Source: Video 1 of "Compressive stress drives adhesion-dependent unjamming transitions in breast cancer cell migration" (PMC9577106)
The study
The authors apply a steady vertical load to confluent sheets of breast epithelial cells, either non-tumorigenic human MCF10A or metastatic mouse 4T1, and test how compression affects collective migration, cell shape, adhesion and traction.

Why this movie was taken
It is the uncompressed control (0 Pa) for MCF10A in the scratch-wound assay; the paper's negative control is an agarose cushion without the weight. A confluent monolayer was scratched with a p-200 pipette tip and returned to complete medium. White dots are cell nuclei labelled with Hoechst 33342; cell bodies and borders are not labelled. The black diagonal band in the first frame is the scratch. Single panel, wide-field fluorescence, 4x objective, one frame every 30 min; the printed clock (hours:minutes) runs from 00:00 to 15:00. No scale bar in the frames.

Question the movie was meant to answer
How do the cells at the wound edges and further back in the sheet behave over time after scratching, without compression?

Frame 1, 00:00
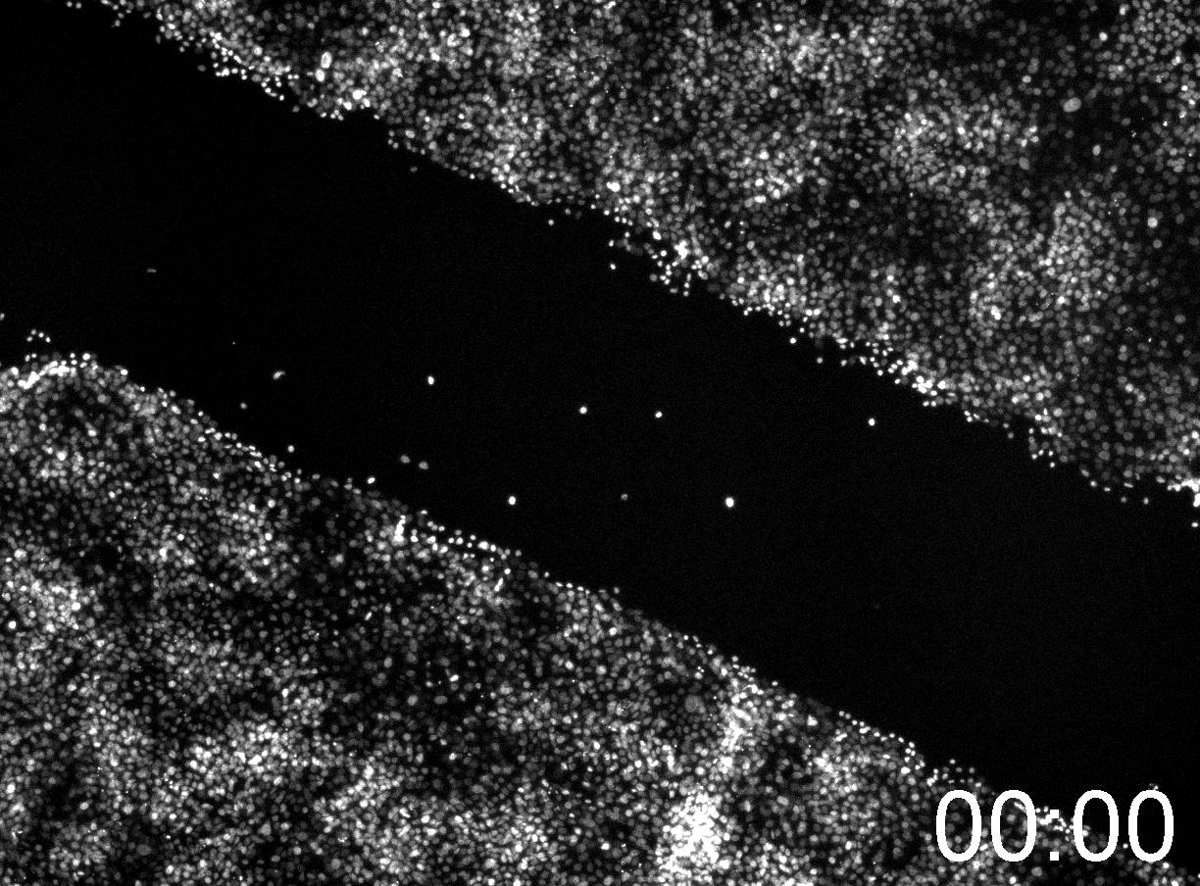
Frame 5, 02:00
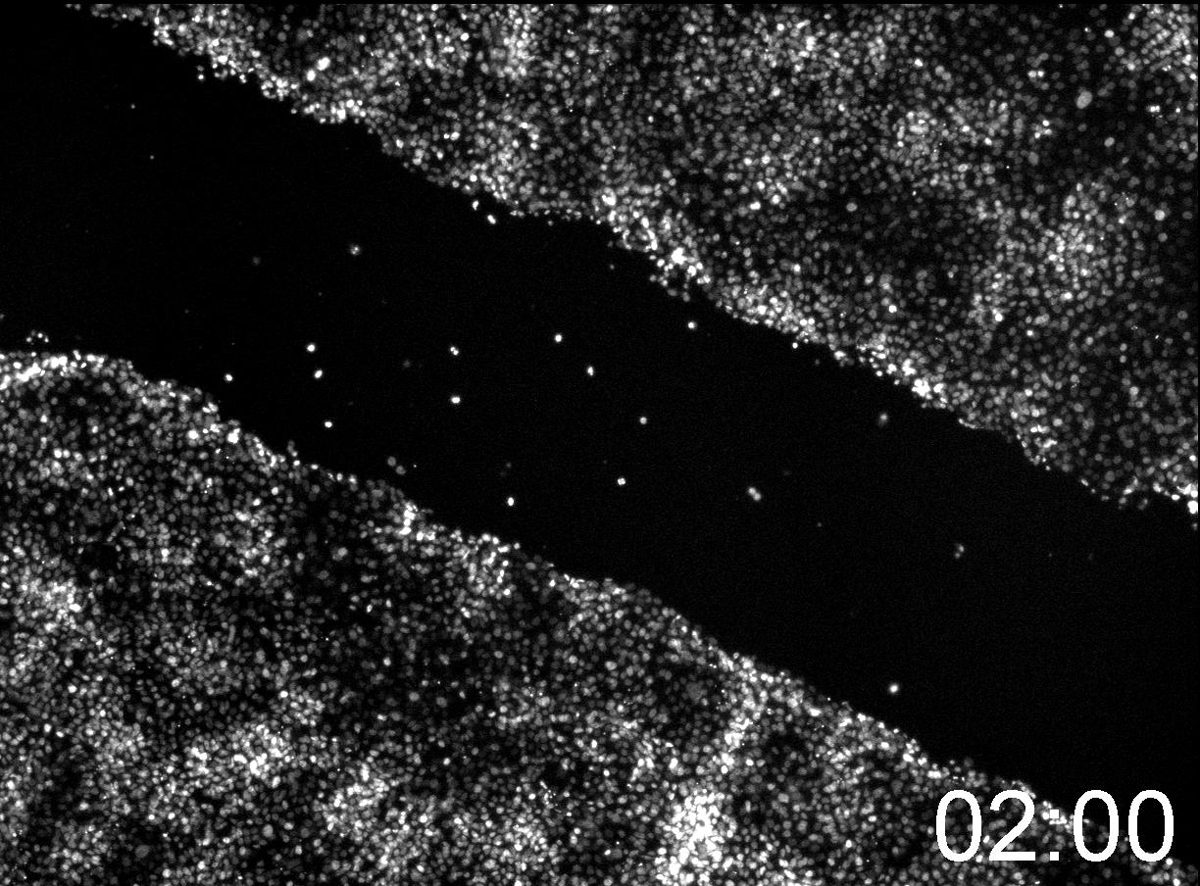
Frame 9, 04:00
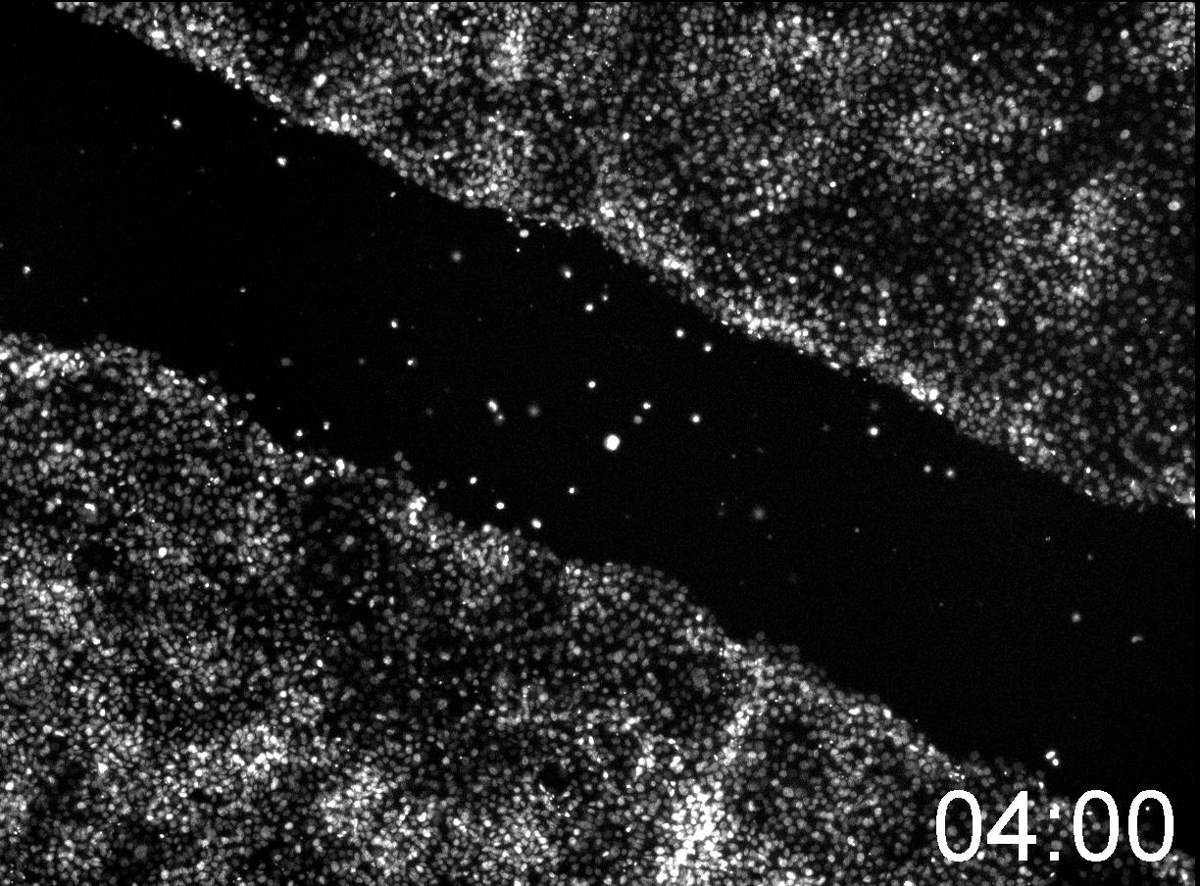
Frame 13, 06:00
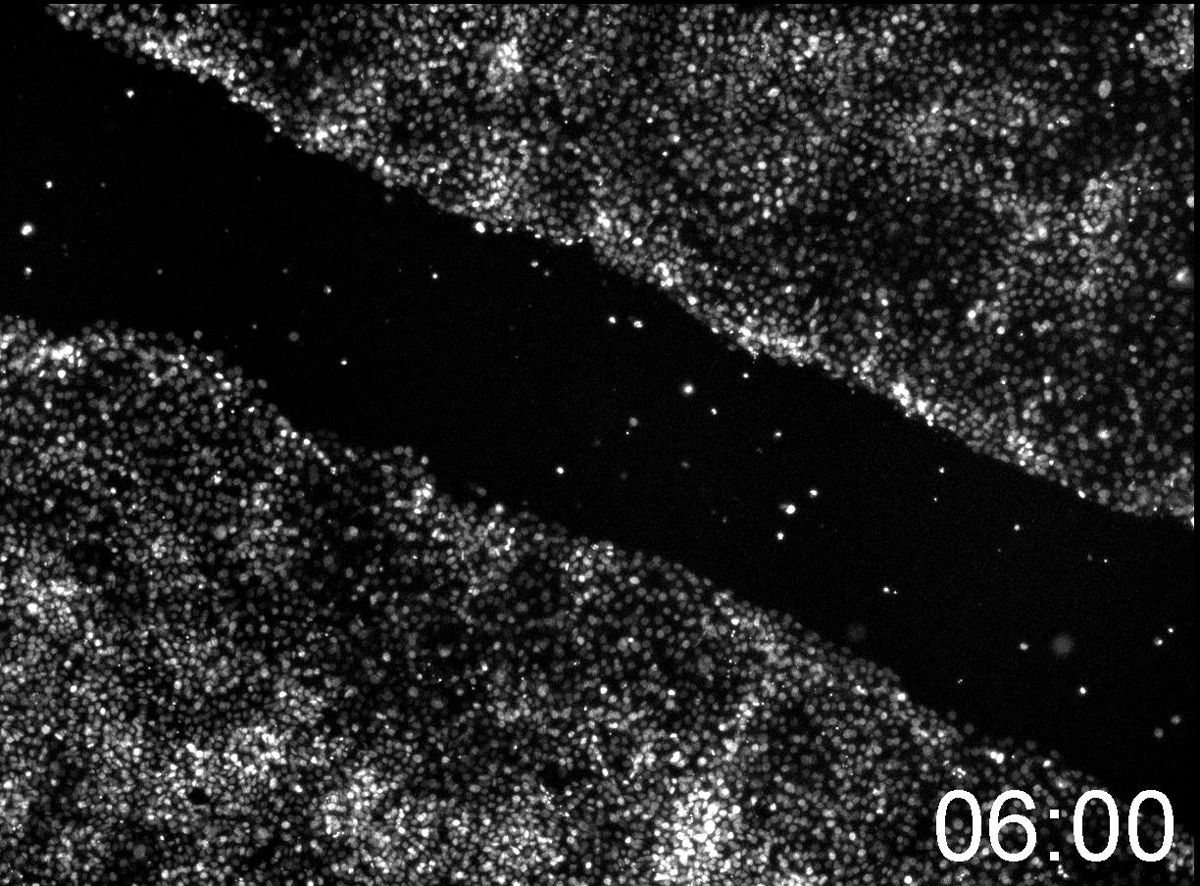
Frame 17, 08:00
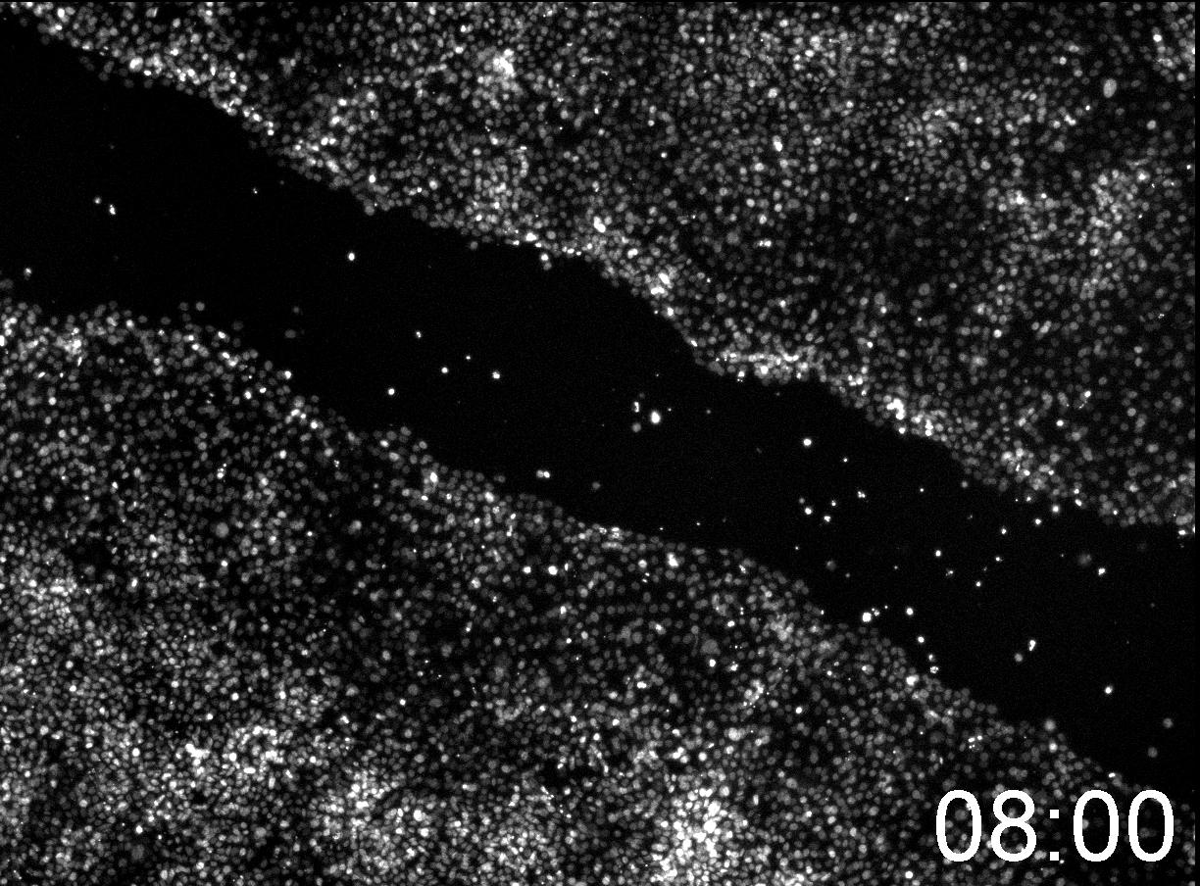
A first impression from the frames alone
A deep part of the sheet flows away from the wound while the nearby edge closes. The crowded patch and nearby landmark nucleus drift toward the clock side and mostly away from the wound. The earlier notes put this at up to about nine nuclear widths, fastest in the first six hours. Another upper patch moves gapward and deep lower patches stay put, so uniform stage drift or a field shift cannot explain it. Epithelial sheets are known to support long-range swirls and pressure-driven flows. Inference: tissue flows down its own density or tension gradient, perhaps toward another free edge or a second damaged area outside the field, independently of the scratch. If so, the scratch margin is not the only boundary driving this sheet, which matters for a baseline control.

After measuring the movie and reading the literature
Deep cells stream away from a closing wound
In one film of a scratched breast-cell sheet, a block of cells deep in one corner moved away from the wound from the first half hour, at about the speed of the closing edge nearby, and had nearly stalled by the end.

What cannot be settled comes first: the cause. The film starts at an unstated delay after scratching, shows one field, and has no beads or unscratched control. It is one region of one sheet, and none of the other three movies shows the effect; none of them repeats uncompressed MCF10A.

The observation itself is firm. In the upper-right corner, 148 of 148 nuclei whose tracks closed forwards and backwards over six hours moved away from the wound, out of 168 started. In the upper middle 25 of 116 did, and in the deep lower sheet 3 of 380. The large nucleus went about 66 px, roughly seven nuclear spacings, half of it along the wound rather than away. The stack was registered after acquisition, but by at most 6 px and mostly in the direction that hides the drift.

All 36 windows in the block were moving away at more than 1 px per frame in the first interval; 33 of 36 still were in hours three to six, and none in the last five hours. The nearby edge advanced meanwhile at a similar speed. Between the two flows the tissue stretched and its nuclear density fell; late in the film the gapward zone spread into it. Speed rises toward the right border.

I infer a local stream whose centre or driver lies outside the field. Wound-directed recruitment would point the other way and arrive late. A fast response to the scratch before the first frame, drag by the cushion and a local substrate shift are unlikely but not excluded. The first reader's mechanism, flow down a density or tension gradient, is not established. Flow lines up with falling density beyond chance in only one of four periods (p=0.022, uncorrected). Less dense places are faster, but that mostly disappears once position is removed, except in one period where it reverses. Tension was not measured. Re-feeding after starvation may permit movement, but the published case builds up far more slowly.

The paper says only edge cells were fast and the bulk was caged. For this corner of its own example, that does not hold in the first hours. Its heat map has no direction, and Figure S1 concerns closure only. Backward-moving regions and wound-independent streams are already described in other sheets. This is a new case of a known kind: a caution that averaging by distance from the edge can hide an opposed flow.

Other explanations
1) Unseen free edge, second scratch, hole or well wall top right. For: speed rises toward the border; 'Scratches were created' in 6-well plates, layout not given. Against: no such edge in view. About 0.35, inside the kept reading.
2) Spontaneous streaming in a heterogeneous sheet. For: complex flows and reversed regions are known; block is less dense than the static lower sheet (5.25 vs 6.65). Against: the visible part has almost no curl, so no swirl is seen. About 0.25, inside the kept reading.
3) Re-feeding after 4 h starvation. For: wound-free streams in re-fed HaCaT. Against: there the peak is at 8-16 h and 48 h starvation is needed for full effect; here one corner only, fastest early. About 0.12 as main driver.
4) Recoil or other fast response to this scratch before frame 1. For: direction away, immediate. Against: lasts hours, nearby edge moves gapward, other deep areas still. About 0.08.
5) Drag by the agarose cushion or local substrate shift. For: no fiducial excludes it. Against: opposed motion within about 100 px, and unmoving lower sheet. About 0.10.
6) Stage drift or registration: about 0.02.
7) Patch changing identity: rejected by closed nucleus tracks.

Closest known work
Nearest, opened: PMC5990758, migrating strips of monolayer; bulk velocity depends on density, and proliferating strips have 'more regions' of negative velocity. Same: cells moving against the front behind it. Differs: strips, not a scratched MCF10A sheet, and no single lasting block described in the passages read.
PMC6131553 (opened): re-fed HaCaT sheets stream over millimetres without a wound. Same: coherent wound-independent stream after re-feeding. Differs: long starvation, slow build-up, whole sheet.
PMC3053312 (opened): model and cited experiments with vortices and jets over 100-200 um behind wound edges. Differs: transient, MDCK.
PMC4109844 (opened): coordination waves travelling back from the wound while cells go toward it. Differs in direction and delay.
PMC9371707 (abstract only): serum-driven sheet displacement.
Left as new: one documented MCF10A scratch field in which a lasting opposed stream and the wound margin stretch the tissue between them.

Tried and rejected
Registration or drift as the cause. Identity change. Density gradient as an established cause: 1 of 4 periods at p<0.05, with a null drawn from the lower sheet of one movie, so weak either way. Fixed debris as substrate marks: none found. Repeat elsewhere: 0 of 3. First coarse pass over other movies used whole-pixel shifts and is replaced. Low-survival tracking (35 of 176) replaced by closed tracks. Physical units not used, since this panel carries no scale bar of its own that I could see.

